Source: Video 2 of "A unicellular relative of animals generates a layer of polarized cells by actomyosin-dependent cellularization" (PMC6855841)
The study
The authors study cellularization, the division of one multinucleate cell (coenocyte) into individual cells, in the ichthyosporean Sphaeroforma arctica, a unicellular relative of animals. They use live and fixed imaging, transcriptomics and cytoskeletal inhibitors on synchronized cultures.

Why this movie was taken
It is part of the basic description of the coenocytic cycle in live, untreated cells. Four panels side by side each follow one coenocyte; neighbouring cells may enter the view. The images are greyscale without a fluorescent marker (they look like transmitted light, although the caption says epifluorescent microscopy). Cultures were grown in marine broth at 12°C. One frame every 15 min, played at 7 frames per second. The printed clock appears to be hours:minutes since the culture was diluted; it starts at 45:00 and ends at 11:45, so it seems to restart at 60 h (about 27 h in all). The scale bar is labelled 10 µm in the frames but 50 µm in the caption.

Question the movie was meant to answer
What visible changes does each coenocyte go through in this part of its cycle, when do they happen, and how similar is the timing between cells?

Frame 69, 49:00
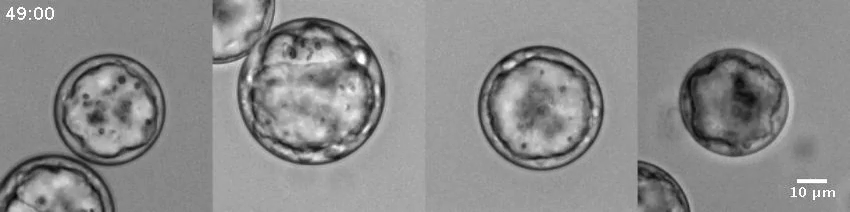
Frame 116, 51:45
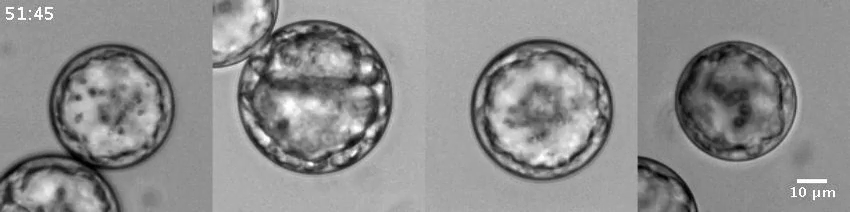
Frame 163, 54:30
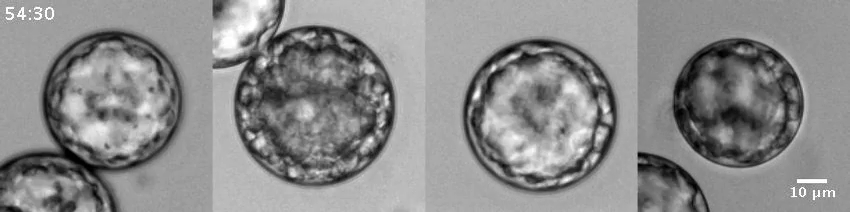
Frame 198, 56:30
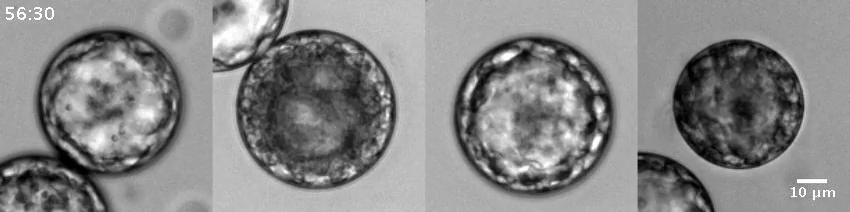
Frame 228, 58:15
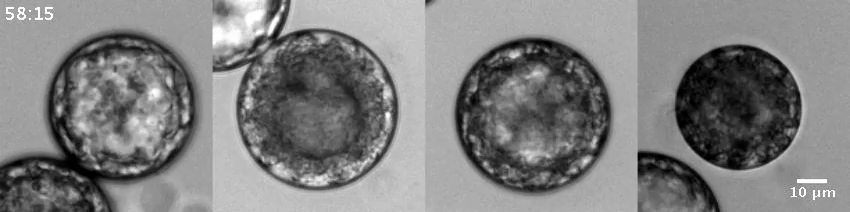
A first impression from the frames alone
Two unequal vacuole-like compartments persist for about 12 h and become the cavity that cellularization surrounds. Seen: a line then a dark band separates a smaller from a larger clear compartment from about 48-49 h. As the cortex deepens, both compartments shrink without visibly fusing. A small lens-shaped cap still sits on the main cavity at 00:45-01:00, shortly before flip. Inference: in this cell the central cavity is a remnant of older vacuole-like space that advancing cytoplasm squeezes, not a space newly made by cellularization. The lasting partition suggests two membrane-bound lumens held apart by a cytoplasmic sheet. Flip still occurs on time, so one single cavity does not seem to be required. The notes follow the band but do not trace it into the cavity.

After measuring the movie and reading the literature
One cell's split interior persists until cellularization
In one of four filmed Sphaeroforma cells, a dark band divides the pale interior into a small and a large part for about 16 hours, and both parts narrow as the dark rim advances, until about half an hour before the abrupt internal change called flip.

What cannot be tested comes first. The movie has no membrane or lumen dye and no z-stack, so it cannot show whether this cell has two closed compartments, or whether they are vacuoles.

A Sphaeroforma arctica coenocyte grows with a pale interior, then darkens at its rim. The dark front advances until an abrupt rearrangement called flip. The claim was that in the largest cell two unequal pale compartments persist and become the cavity that the front closes around.

The observation holds in 1 of 4 followed cells. With repeated frames removed and the wall centred, a dark band crosses panel 2 from 45 h; it is sharp by about 48.5-49 h. Its angle stays at 82-98 degrees to 56 h, with a position scatter of 0.02-0.04 radii. The small part then narrows from 48 to 20 pixels and the large part from 77 to 61. A cap is visible to about 61.0 h and flip comes at 61.5 h.

Several measurements weaken this. The band is no darker than central material in the other cells, and panel 4 has a bar whose angle recurs in most bins, though its position is less fixed. The band search fails after 56 h. The tracker that bridges the gap always finds some minimum and had no control run on other panels. The partition is faint near 59.25 h and unresolved in the last image before flip, so opening or fusion there is possible. The published kymograph that probably shows this cell has no band, perhaps because its line is parallel.

The interpretation is partly supported. In 3 of 4 cells the pale interior narrows into the later cavity with no new space appearing: densely followed in panel 2, by eye in panels 1 and 3, and too dark in panel 4. That advancing cytoplasm squeezes it is inferred. The vacuole reading is doubtful: one paper reports few large vacuoles and another reports compartments open to shared cytoplasm. Flip was not delayed, as this cell is the first of the four to flip, but one cell with an unproven partition cannot show that a single cavity is unnecessary.

There is no clear repeat: 0 of 5 cells in Video 1, one doubtful patch in Video 4, and three other movies that cannot test it.

The source paper, the nearest work, reports front, cavity and flip. What is left as new is a two-part interior in one cell, most simply a shelf or sheet of dense material. It is a real but minor variant.

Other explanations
1. One continuous interior indented by a shelf of dense material (a form of the best explanation): about 40%. For: diffuse band before 48 h, weak contrast at 59.25 h. Against: a sharp line reaching both sides at 49-51 h. A single plane cannot decide.
2. Two membrane-bound lumens held apart by a complete sheet (the other form): about 25%. For: straight sharp line, unequal shrinkage. Against: no membrane marker; few large vacuoles reported.
3. A bar-shaped central granule or strand cluster, as in other cells: about 30%. For: all four cells have equally dark central material, and panel 4 has a bar whose angle recurs over many hours. Against: panel 2's fixed angle and position for 11 h, and the sharp line across the whole interior.
4. Optical or encoding artefact: about 5%. Repeats were removed and the band stays fixed relative to the centred cell.
Separate question - cavity newly made at cellularization: about 20%. Against: continuous narrowing in 3 of 4 cells. A change of bounding membrane would be invisible here.

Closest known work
Nearest: PMC6855841 (source; passages and figures opened). Same: dark front, internal cavity, flip. New here: only the two-part interior in one cell, and the by-eye continuity of the pale interior with the later cavity.
PMC13710129 (2026, same species; passages opened): inward furrows, compartments open to shared cytoplasm until late, flip when furrows converge at the centre; no hit for vacuole, cavity or lumen. Its images were not viewed.
PMC6013282 (2018, passages opened): most S. arctica cells lack large vacuoles; related Sphaeroforma can have them.
PMC8963540 (keyword check): no match.
Plant endosperm (only as cited in the source): peripheral cells around a central vacuole; similar layout, different mechanism.

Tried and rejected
A first circle fit gave no output and a second used wrong starting centres; both were replaced. Band contrast does not separate panel 2 from the other cells, and the best-band search fails after 56 h. The kymograph tracker has no control run on other panels. Partly visible neighbour cells were inconclusive. Brood size, 3D continuity and membrane identity could not be measured. An earlier draft said panel 4's band was stable only at 54-56 h; the same table shows its angle recurring in most bins, and this is corrected.

